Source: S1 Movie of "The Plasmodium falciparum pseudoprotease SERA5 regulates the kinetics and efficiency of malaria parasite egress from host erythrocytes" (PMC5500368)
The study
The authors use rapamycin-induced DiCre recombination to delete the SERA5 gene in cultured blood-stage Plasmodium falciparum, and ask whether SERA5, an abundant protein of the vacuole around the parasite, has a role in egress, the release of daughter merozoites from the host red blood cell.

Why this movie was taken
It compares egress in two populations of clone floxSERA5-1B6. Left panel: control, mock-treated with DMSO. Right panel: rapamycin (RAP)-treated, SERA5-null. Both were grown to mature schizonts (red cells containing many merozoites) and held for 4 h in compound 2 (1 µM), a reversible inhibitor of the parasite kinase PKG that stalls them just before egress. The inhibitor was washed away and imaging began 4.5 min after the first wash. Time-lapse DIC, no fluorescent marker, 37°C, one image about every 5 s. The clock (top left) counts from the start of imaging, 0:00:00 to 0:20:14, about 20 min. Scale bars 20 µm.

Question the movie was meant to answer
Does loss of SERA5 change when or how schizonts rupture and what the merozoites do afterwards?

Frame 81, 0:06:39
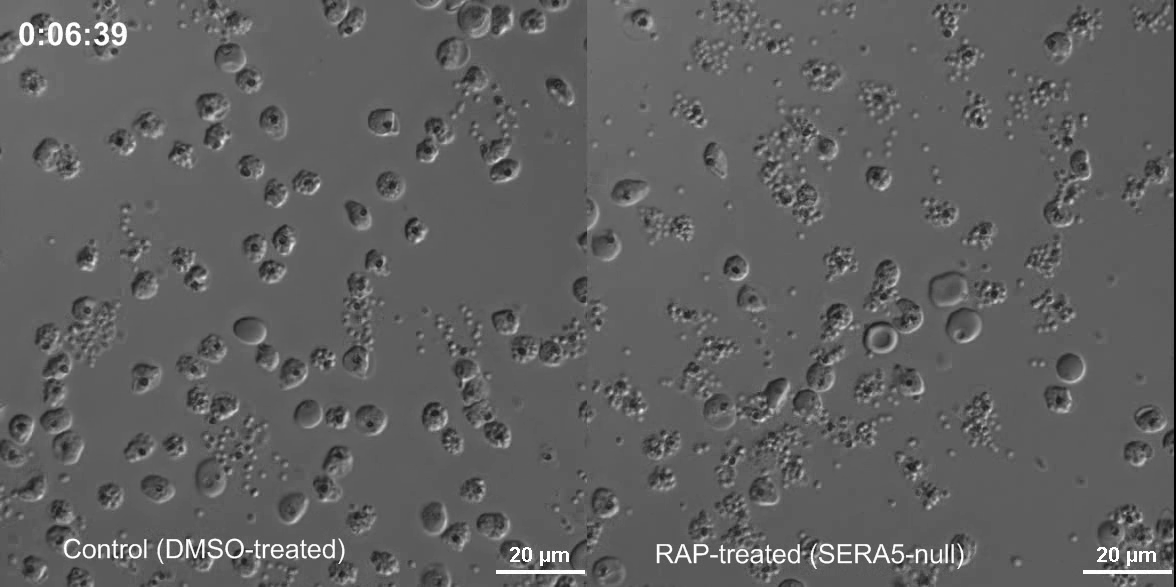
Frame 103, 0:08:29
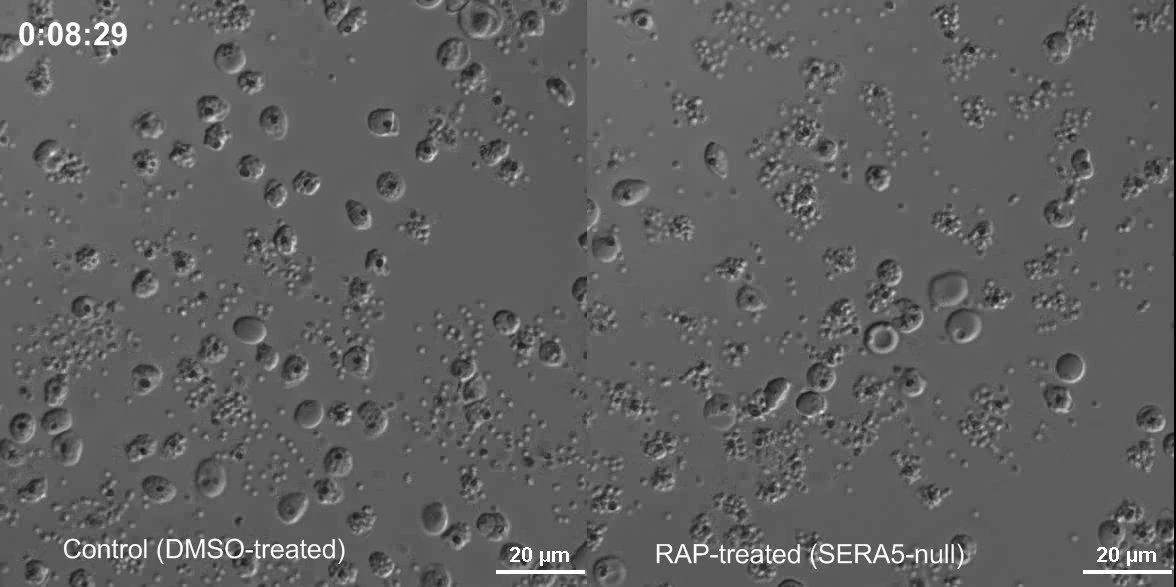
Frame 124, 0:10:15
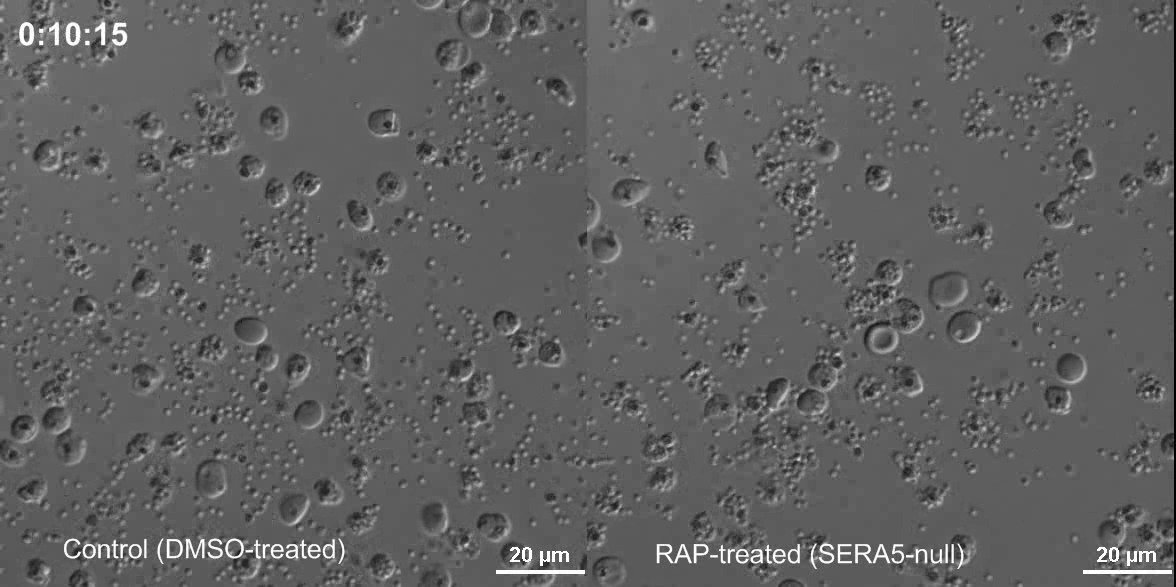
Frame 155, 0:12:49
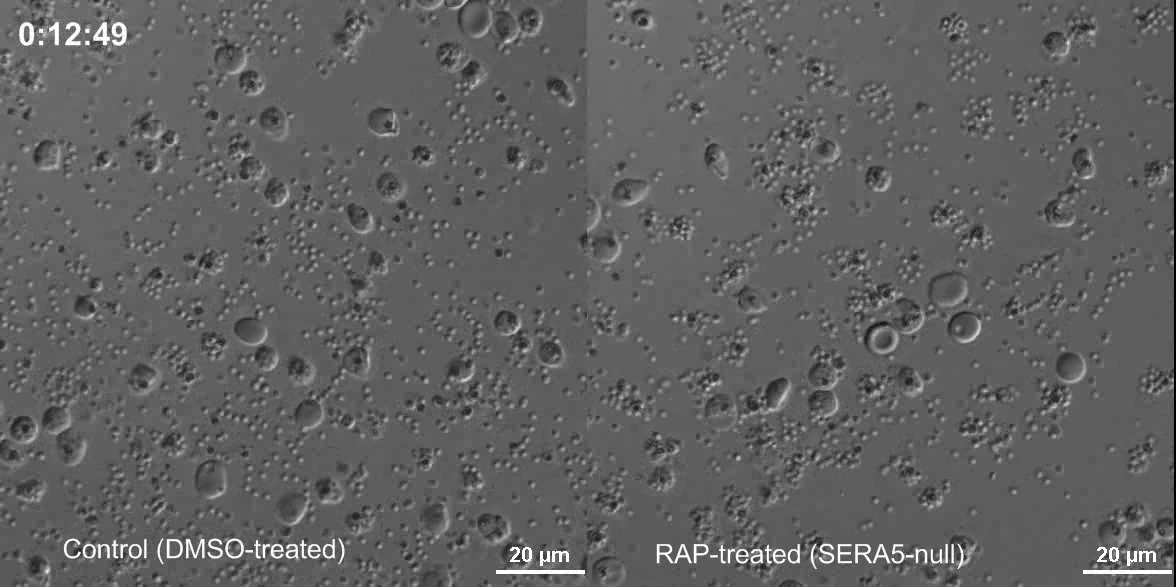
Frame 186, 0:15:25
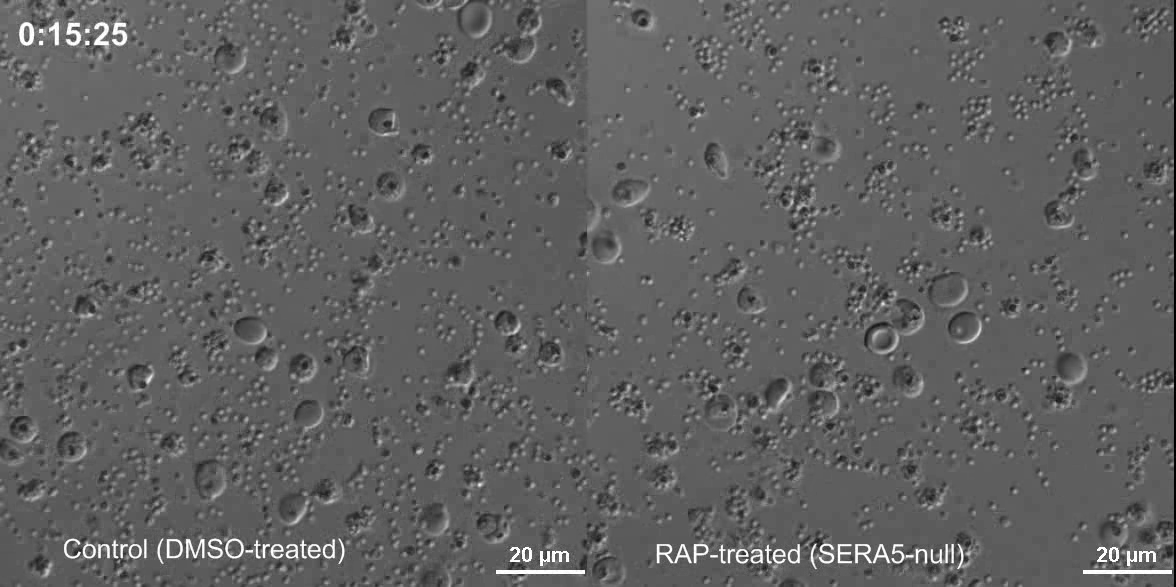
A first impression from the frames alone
SERA5-null merozoites stay bunched for many minutes after opening while most control merozoites scatter within about a minute. Seen: many null clusters opened in the first 5 min are still recognisable at 20:14, while most control ruptures become scattered single merozoites. Null clusters loosen slowly, so the block is partial. Inference: opening and dispersal are separable steps, and losing SERA5 makes the first earlier and the second worse. Premature opening may leave membrane or spectrin incompletely dismantled. Merozoite adhesion is an alternative.

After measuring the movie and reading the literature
Parasites lacking SERA5 open but scatter slowly
When malaria parasites lack the protein SERA5, the infected red cell opens early but most groups of daughter parasites loosen over minutes instead of scattering within about a minute; this is real and is the published result of the source paper.

Normally a red cell full of malaria merozoites bursts and scatters them. The first reader saw that SERA5-null cells open but their merozoites stay bunched. That is correct. With single cells aligned on their own rupture, 13 of 16 null cells were still compact at 20 s, against 2 of 10 controls. Area starts equal (39 v 37 um2) and differs at 40 s (97 v 55, p=1.5e-4; the p value includes one cell listed twice).

Several measurements narrow the claim. Three null cells spread as widely as controls. By 4 min, 11 of 16 nulls fall inside the control range of spread, partly because neighbours drift in. Background fills faster in the control panel. So the delay lasts minutes and is partial; persistence to 20 min was seen in some groups but not counted. This is one field per genotype, unblinded.

By eye, bunching repeats in 4 of 4 opened movies containing nulls, including one without PKG inhibitor. RAP-treated parental parasites scatter in the one control movie opened, although one of two close-up ruptures was slow. In the mixed complementation movie only one of two central rescued cells scattered.

The source paper reports this as a main result, in Fig 4 and S2 Fig, and proposes the same mechanism: rupture before the membranes are properly dismantled, with merozoites held in the residue. What is seen here is opening and slow loosening. The tether is untested in this movie. Membrane stain at two ΔSERA5 clusters favours trapping over mutual stickiness, but membrane vesicles also follow control rupture, and shaking helps controls as well. Spectrin was not examined. That early opening causes poor dispersal is inference.

One small lead of mine: spread within nulls does not correlate with rupture frame. But only two measured null cells opened inside the control time window; both stayed tighter than all 10 controls from 20 to 120 s. A third, later one overlapped the controls at 40 s. With so few cells, and no marker of when each cell's egress programme began, this cannot separate SERA5's role in timing from a role in dismantling.

The nearest other result I opened is LCAT loss, where merozoites also clump although opening is delayed; so opening time and dispersal are already known to come apart. MSP1 truncation also traps merozoites.

The finding is real and ordinary in the sense that matters here: it is the paper's own headline. A live marker of PKG or SUB1 onset, with rupture and membrane stain in the same cell, would be the useful next test.

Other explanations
1. Merozoites sticking to each other without membrane (about 15%). For: rosettes persist and DIC shows no membrane. Against: membrane at both clusters in S2 Fig C; free singles do not visibly reassemble (by eye, not counted). No shear or protease test possible here.
2. SERA5 acts on dismantling separately from timing (about 35%; overlaps with the main explanation, since it concerns only the cause of incomplete dismantling). For: no correlation of spread with rupture frame. Against: few late events, each cell's start time unknown; with E64 the timing difference is much reduced (phalloidin labelling p=0.02; PVM rupture not different), which links timing to a cysteine protease.
3. Inhibitor or rapamycin artefact (<3%). Against: bunching without inhibitor in S2; RAP-treated parental parasites scatter in S3.
4. Different density or flow between panels (about 5%). Against: low drift. S9 has both cell types in one chamber, but only 1 of its 2 central rescued ruptures scattered, so it does not settle this.
5. Nulls merely watched for longer (<3%): removed by aligning on rupture.

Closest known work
Nearest: PMC5500368, the source (passages and figures opened). Same movie, observation and proposed mechanism. Left as new: only an area-versus-time measurement, and the absence of a correlation with rupture time.
PMC10325081 (passages opened): LCAT-null P. falciparum merozoites also clump and disperse poorly, and shaking rescues growth; but opening is delayed, not early.
PMC4608996 (passages opened): MSP1 truncation gives abortive rupture with trapped merozoites, in a spectrin-binding context; no early opening in the passages read.
PMC8479079 (searched within): MSA180; nothing relevant returned for SERA5 or trapping.
PMC8167364 (abstract only): SERA6/MSA180 and beta-spectrin breakdown.

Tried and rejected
Whole-field merozoite detection with pair correlation: at frame 244, neighbour excess within 5 um 1.13 null v 0.89 control, expected direction; but mean neighbours within 3 um were almost equal (1.34 v 1.26), and the detector misses packed merozoites and fires on schizonts, so it is not used.
Automatic event detection: 1301 mostly false events; events were picked by eye instead. In S3 it was dominated by a field-wide jump at frame 34 (8 of 10 picks), so S2-S5 and S9 were judged by eye only.
Whole-field texture area (fraction above the lowest threshold at frame 244, 0.90 control v 0.75 null) depends on merozoite number.
My first late-null grouping (n=6, frame 54 on) was wrong as a matched-time test: two events precede the control window, one follows it, and one repeats a cell. Its p values are withdrawn.

